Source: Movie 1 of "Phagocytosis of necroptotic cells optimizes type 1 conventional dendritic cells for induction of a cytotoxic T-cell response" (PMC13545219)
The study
The authors engineered mouse TC-1 lung carcinoma cells so that adding the inducer cumate switches on a chosen cell death gene. They use these lines to compare how debris from tumour cells dying in different ways affects mouse dendritic cells and the T-cell response.

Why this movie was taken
It is part of the validation of the inducible lines. The cells are TC-1-iBimS, which overexpress the BH3-only protein BimS, intended as the apoptosis trigger, when given cumate (800 µg/mL in the methods). The caption names no inhibitor; other movies in the set add a caspase or MLKL inhibitor. Single panel, Incucyte live imaging: grey is the transmitted-light view of the cells; red is taken to be Cytotox Red Dye, which reports loss of plasma membrane integrity. The printed clock runs from 0 h to 21 h over about 22 distinct frames, so roughly one per hour; the exact delay after cumate addition is not stated. Field 1.75 x 1.29 mm; scale bar 400 µm.

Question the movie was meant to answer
After BimS induction, do cell shape and Cytotox dye uptake change over time, and if so when and how?

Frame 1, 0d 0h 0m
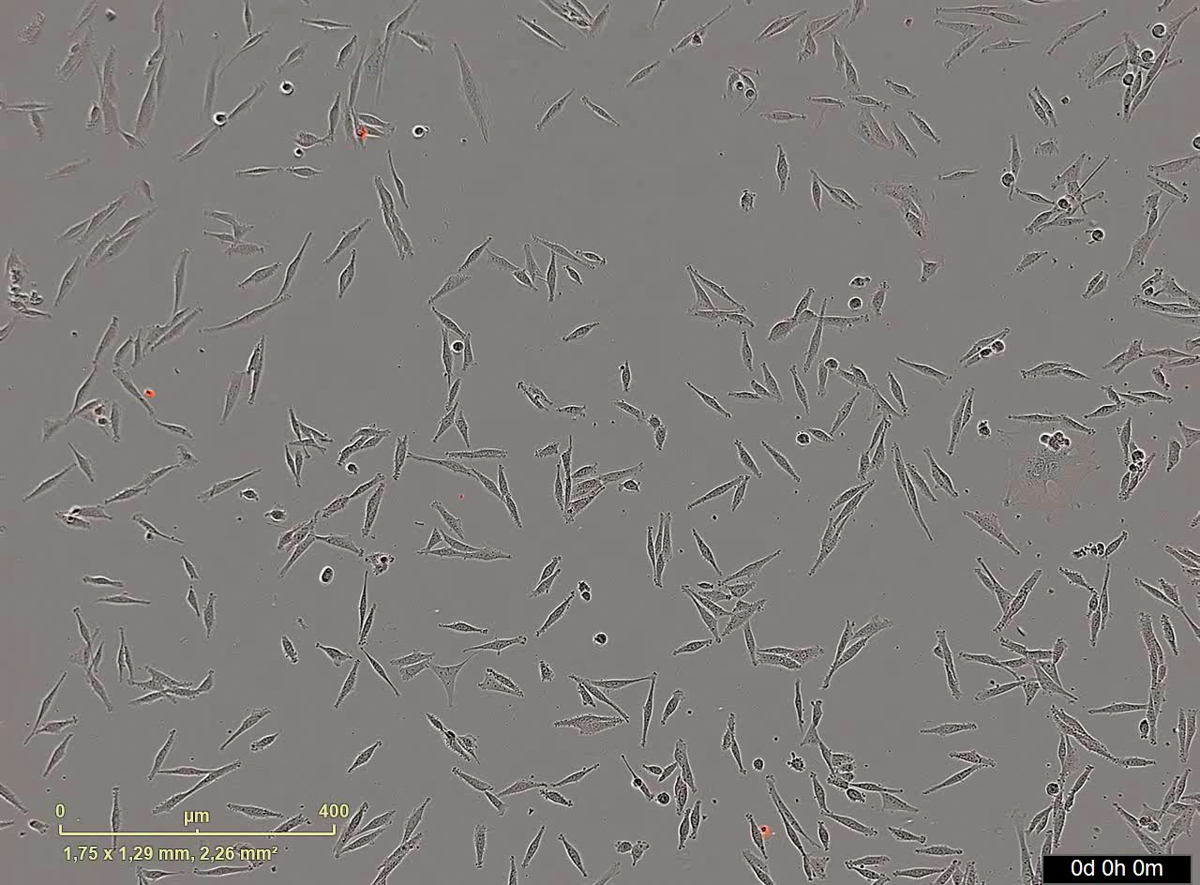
These TC-1 lung carcinoma cells carry a death switch upstream of the mitochondria: cumate turns on BimS, a short, potent Bim isoform. From other work, BimS neutralises pro-survival BCL-2 proteins and helps activate BAX and BAK, which permeabilise the outer mitochondrial membrane. Released cytochrome c then drives apoptosome assembly and activates caspase-9, then caspases-3 and -7. These dismantle adhesion and the cytoskeleton, so cells shrink, round and bleb while the plasma membrane still excludes dye. Cytotox, which stains nucleic acids once that membrane fails, should therefore lag behind the shape change, marking secondary necrosis, since no phagocytes have been added to clear the corpses. The movie tests whether, and in what order, these two steps occur.

At clock zero the population is still largely healthy. Most cells are spread, spindle-shaped and attached in a sparse layer, so their adhesions and cytoskeletal tension are intact, and only a few spots are clearly Cytotox-positive. Scattered round, dye-negative cells could be mitotic, loosely attached or already dying; the knobbly clusters look more like blebbing cells, probably background death or early responders. One very large, flat cell is probably polyploid or senescent. Because the delay after cumate is unstated, this frame may not be a true pre-induction baseline.

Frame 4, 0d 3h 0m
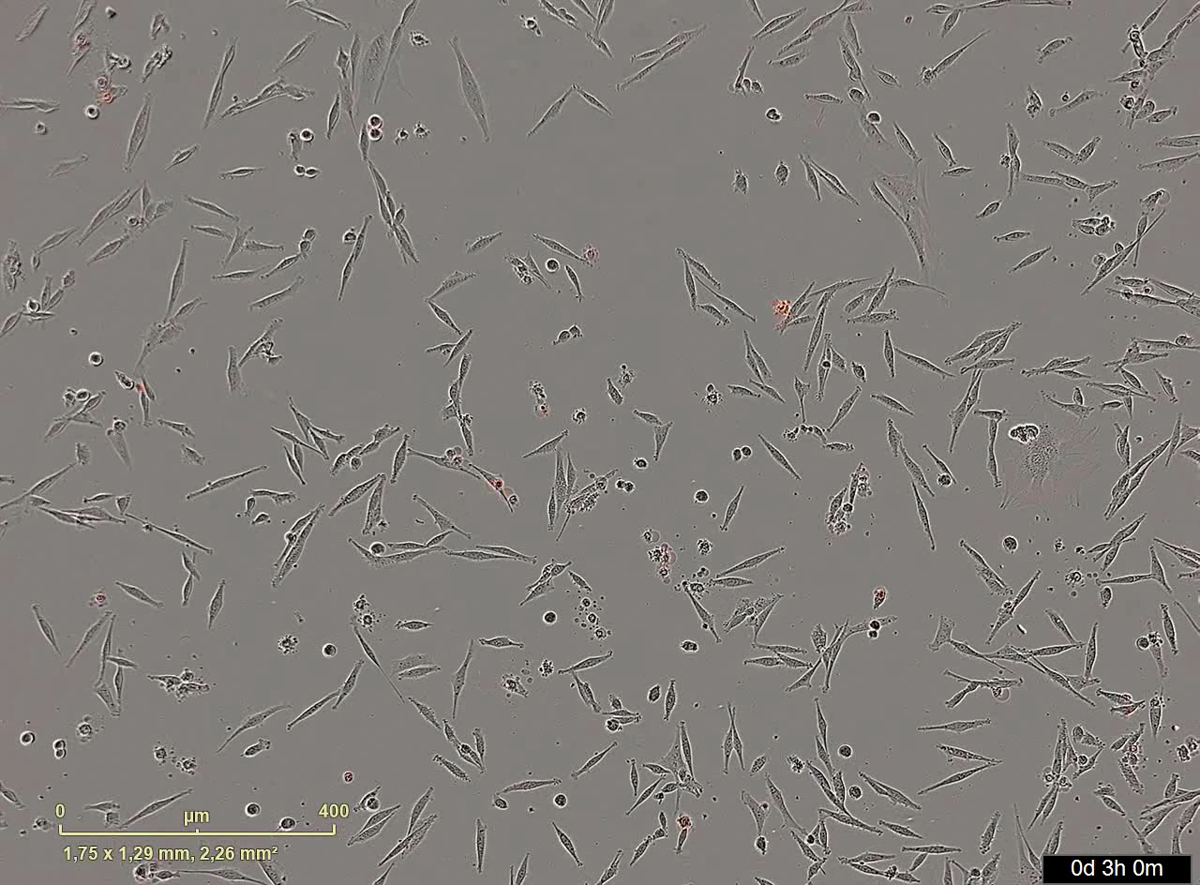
The population has entered an asynchronous first wave of apoptosis-like death. Over these three hours, formerly spread cells retract, round and bleb, and some break into clusters of small bodies. Few do so at 1 h and many more by 3 h, yet most cells remain spindle-shaped. Probably each cell commits once its BimS overwhelms its own BCL-2 reserve. From other work, caspase-cleaved ROCK1 then drives the actomyosin contraction behind blebbing, although caspase activity is not measured here.

Most blebbing cells still exclude Cytotox, so shape collapse precedes membrane failure. The lag can be short: one cell in the upper centre is rounded at 1 h, blebbing and faintly stained at 2 h, and strongly Cytotox-positive at 3 h.

Rounding alone does not mean death. Several smooth, dye-negative round cells at 2 h are pairs at 3 h, probably having divided, so uncommitted cells still appear to be cycling.

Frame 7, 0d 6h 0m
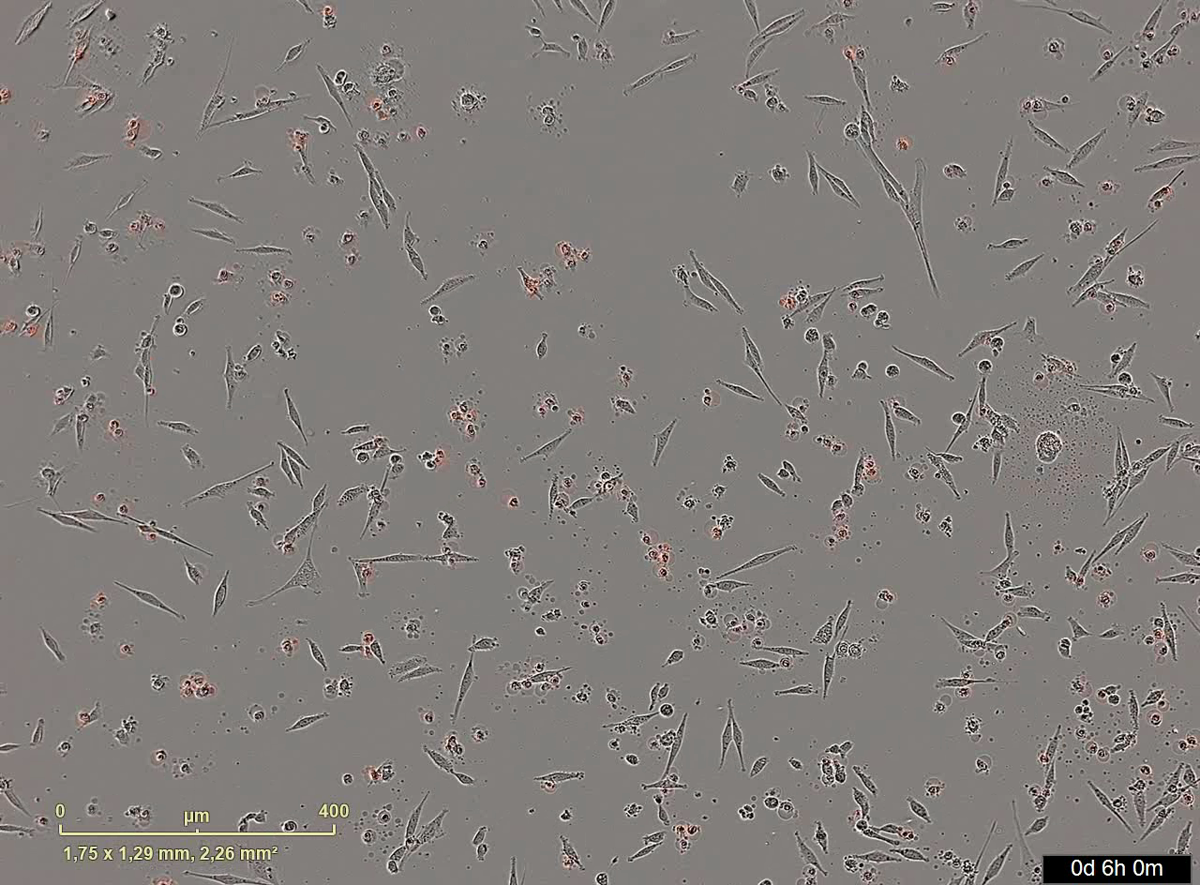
Death is accelerating: roughly half of the cells spread at the start have now rounded, blebbed or fragmented, although many spindles remain attached. Hour by hour more cells collapse, with no shared moment of death, which fits each cell reaching its own mitochondrial threshold.

The giant flat cell shows execution at large scale. It is spread at 4 h, contracted and blebbing at 5 h, and by 6 h a compact body with a shallow pale cap amid small particles scattered over its former footprint. A second large flat cell and a broad spindle near the top edge, both spread at 5 h, are compact bodies ringed by particles at 6 h, and the flat one already carries a pale bubble. In other adherent cells, caspase-cleaved ROCK1 drives a retraction that leaves membrane on the substrate, which rounds into vesicles of about 2 µm [PMC12528690]; these particles are probably similar. The giant cell's body shows no clear Cytotox, so even this cell dismantles itself before its membrane clearly fails. Its size did not protect it.

Cytotox-positive corpses also accumulate, mostly where cells had already blebbed, as expected for secondary necrosis. Some carry pale, swollen membrane bubbles, consistent with late osmotic swelling. Caspase-3-cleaved gasdermin E could contribute but is untested here, and in other models secondary necrosis proceeds without it [PMC12697764].

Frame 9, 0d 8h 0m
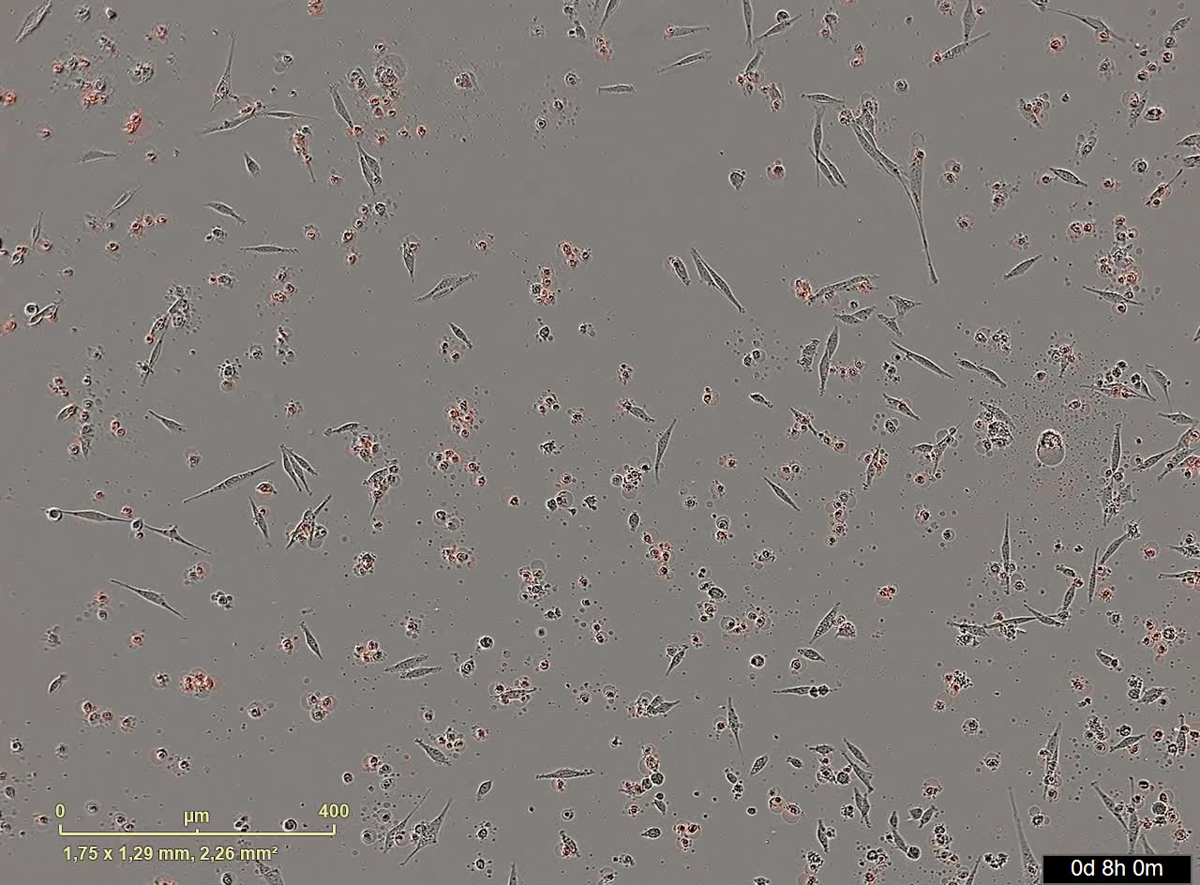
The population is moving from cell dismantling into membrane failure: Cytotox-positive corpses are now common across the field, while fresh cells keep entering the blebbing stage. Beside the giant cell, a group of cells, several still elongated at 6 h, becomes a blebbing cluster by 7 h and still largely excludes dye at 8 h. Commitment therefore remains staggered.

The giant cell now shows the later step. The shallow pale cap of 6 h swells by 7 h into a smooth, clear bubble, while the granular contents gather at the other side; by 8 h the bubble is slightly wider, about 40 µm, with only faint Cytotox signal in the condensed part. Probably its membrane has detached from the failing cortex and, as ion control is lost, water enters. This swelling starts within about an hour of the contraction and most of it is done within two, before clear staining. That order supports secondary rather than primary necrosis, although swelling alone cannot identify the pore or rupture mechanism.

Small bodies accumulate between cells with no phagocytes to remove them. A minority of spindles remain attached and dye-negative, probably with lower BimS or greater BCL-2-family reserve.

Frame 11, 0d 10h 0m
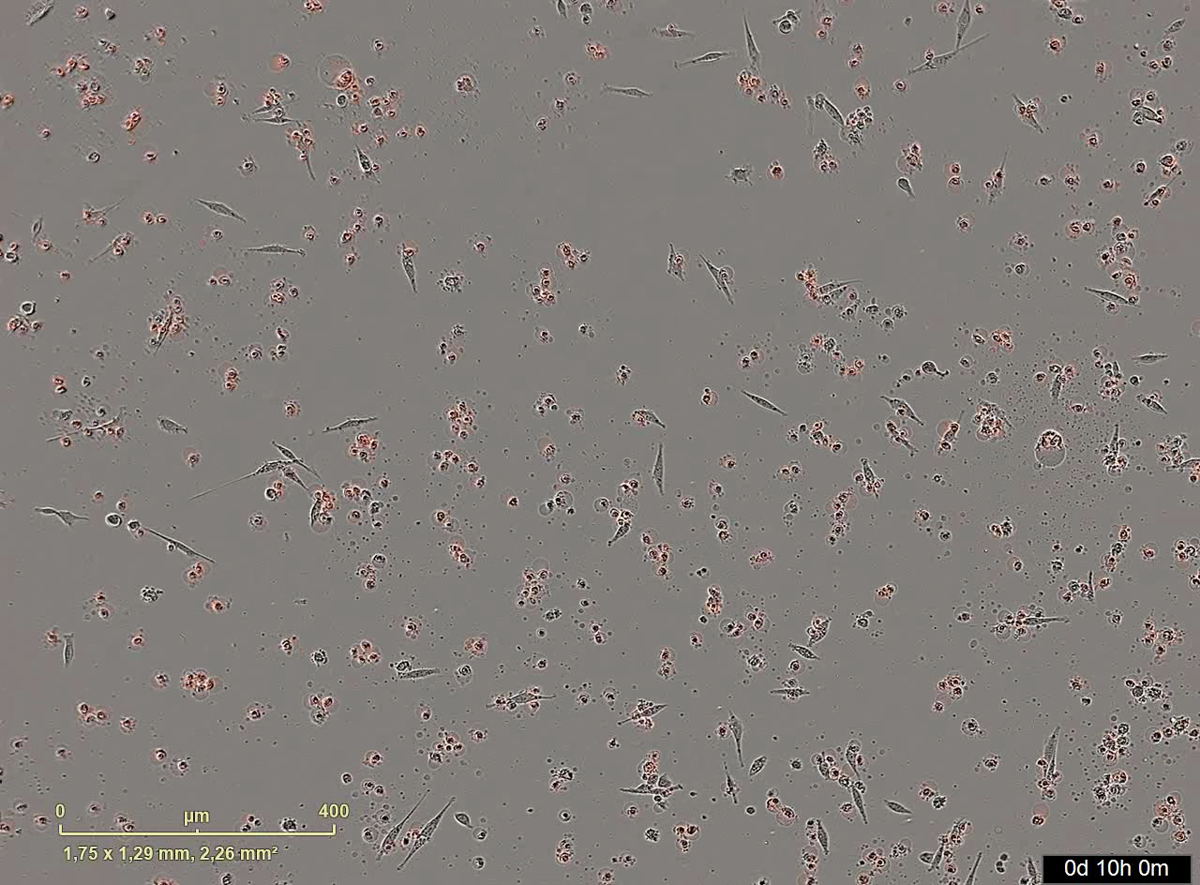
Apoptosis is now reaching most of the cells that held out. Many spindles still stretched at 8 h, including a chain below the giant cell, have become blebbing clusters by 10 h, leaving only scattered attached cells. Many of the holdouts I attributed to lower BimS or greater BCL-2-family reserve were therefore delayed rather than resistant. Their later collapse probably reflects continued BimS accumulation or slow loss of short-lived protectors such as MCL-1.

The cluster beside the giant cell shows the order well: blebbing by 7 h and largely dye-excluding at 8 h, it is clearly Cytotox-positive by 10 h, a lag of roughly two to three hours. The giant cell's bubble has barely enlarged, while Cytotox has strengthened in its condensed part. Its clear bubble probably stays dark because it holds little nucleic acid, so its lack of stain does not show an intact membrane. Swelling may have slowed because the membrane now leaks, though the pore remains unidentified.

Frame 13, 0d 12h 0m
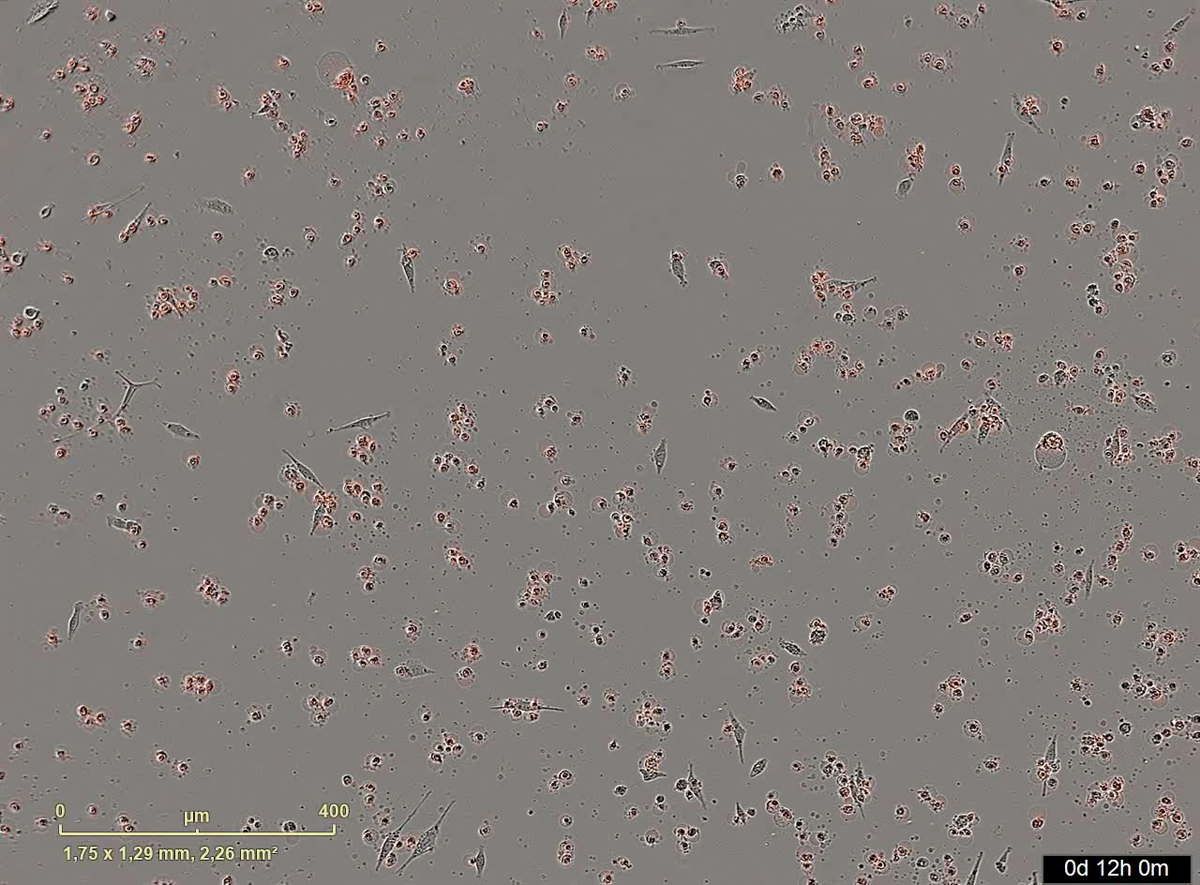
The late responders are now being lost, so the surviving fraction keeps shrinking without a synchronous endpoint. Near the left edge, a cell that is blebbing but unstained at 10 h is clearly Cytotox-positive by 12 h, so its membrane fails about two hours after it collapses. A long spindle just above it is still stretched at 10 h, shortens onto a pair of older, already stained corpses at 11 h, and lies in a compact stained cluster with them by 12 h. The stain beside it at 11 h belongs to those corpses, so the moment its own membrane fails cannot be read. Commitment can therefore come late, yet execution is still quick, consistent with a slow, variable approach to the mitochondrial threshold followed by rapid caspase-driven dismantling. Below and left of the giant cell, another cell rounds and becomes a blebbing cluster while largely excluding dye, so the original order still holds.

Several central spindles have shortened, probably losing adhesion or tension, although migrating cells also shorten. A few cells remain long or branched and dye-negative; these may have low BimS or stronger BCL-2-family buffering.

The giant cell's bubble holds its size while Cytotox stays confined to the condensed contents. This plateau fits a leaky membrane that no longer sustains osmotic swelling, but does not prove it.

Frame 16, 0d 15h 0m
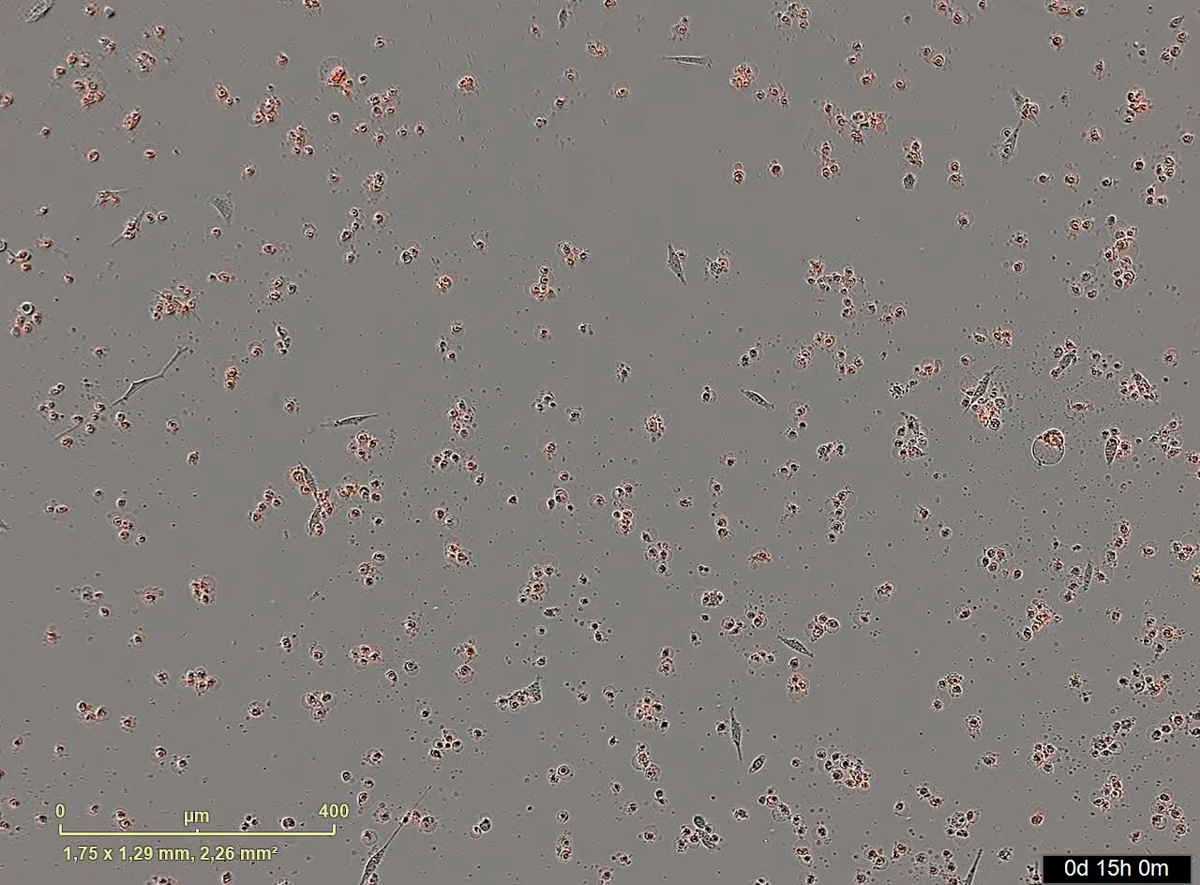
The BimS-driven wave is now tapering because few live cells remain, yet holdouts are still dying. Of two neighbouring spindles near the top edge, one has collapsed into bodies at 13 h while the other remains attached at 15 h. Neighbours sharing the same medium can therefore respond hours apart, consistent with cell-to-cell differences in BimS dose or BCL-2-family buffering.

These late cells look functional until they commit. The branched cell at the left reshapes into a long, thin, dye-negative cell, so it still remodels its cytoskeleton and adhesions. Left of the giant cell, a smooth round cell at 12 h appears to respread into a long spindle by 14 h, then a blebbing, weakly stained cluster occupies its place at 15 h. Execution is again rapid.

Total Cytotox signal has turned over: it was highest at 12 h and is about a fifth lower at 15 h, although cells are still dying, because older corpses are losing stain. Their nucleic acids may be degrading or leaking out, or the dye may be bleaching. Dimming therefore does not indicate membrane repair. The giant corpse's bubble remains stable, and its condensed part does not dim.

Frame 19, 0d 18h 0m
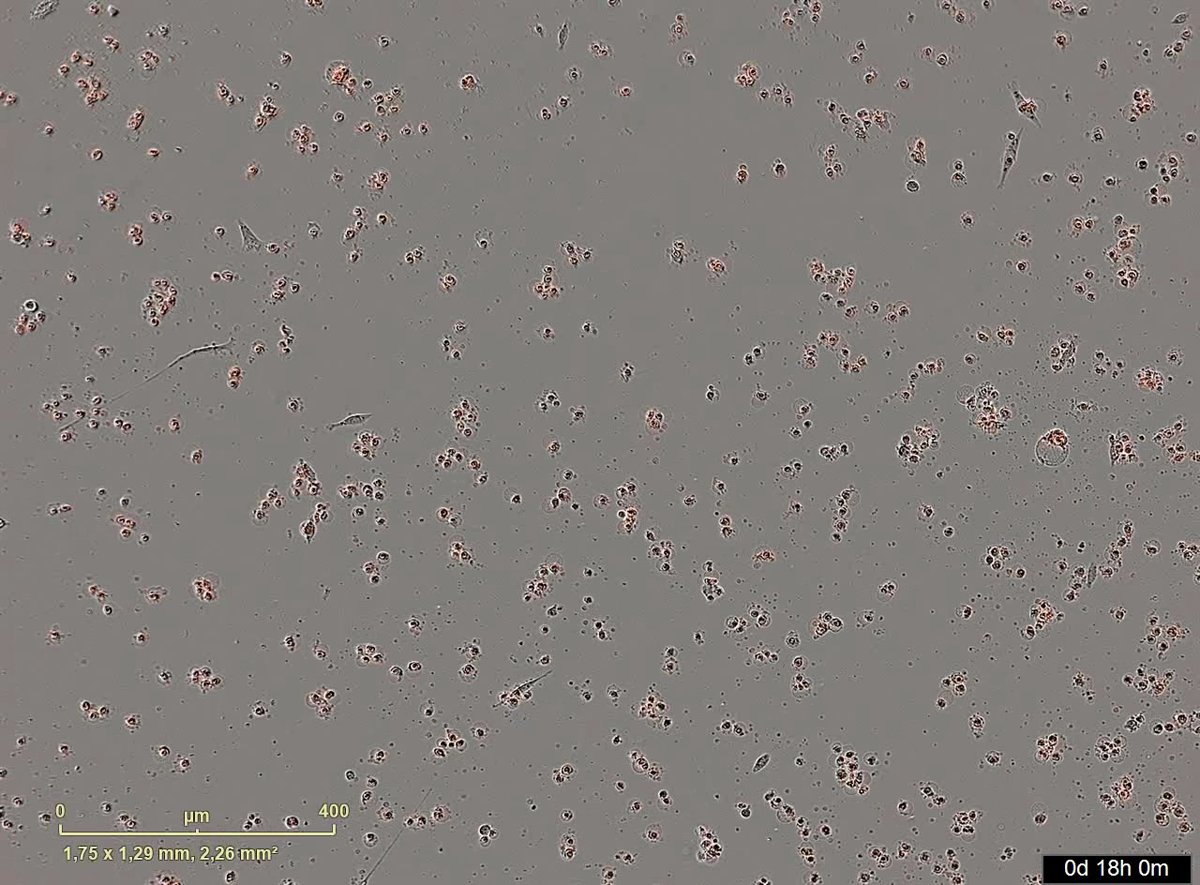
The last holdouts are still entering apoptosis, each with its own delay. The top-edge spindle that outlived its neighbour at 15 h stays stretched at 16 h and has rounded by 17 h. A central cell, already shortened at 16 h, becomes a blebbing cluster over the same hour. Below it and toward the giant corpse, another is long at 16 h, then compact, blebbing and still largely Cytotox-negative at 17 to 18 h. Even these latest deaths therefore keep the order of shape collapse before membrane failure, with collapse taking about an hour or less.

A few dye-negative cells still look functional: the long thin cell at the left remains extended, and a cell above it shifts position and changes shape. Whether they are resistant or merely later is unresolved.

Cytotox has dimmed further in many older corpses, so total signal now underestimates cumulative death. Stained nucleic acid may be degrading or leaking; part of the drop between 17 and 18 h is probably imaging, since the paper's RIPK3-line movie shows a similar step at the same clock time. Yet the giant corpse's condensed part becomes more intensely stained while its bubble keeps its size, so the fading is not uniform across the field. Its large DNA content is probably compacting, or still binding dye.

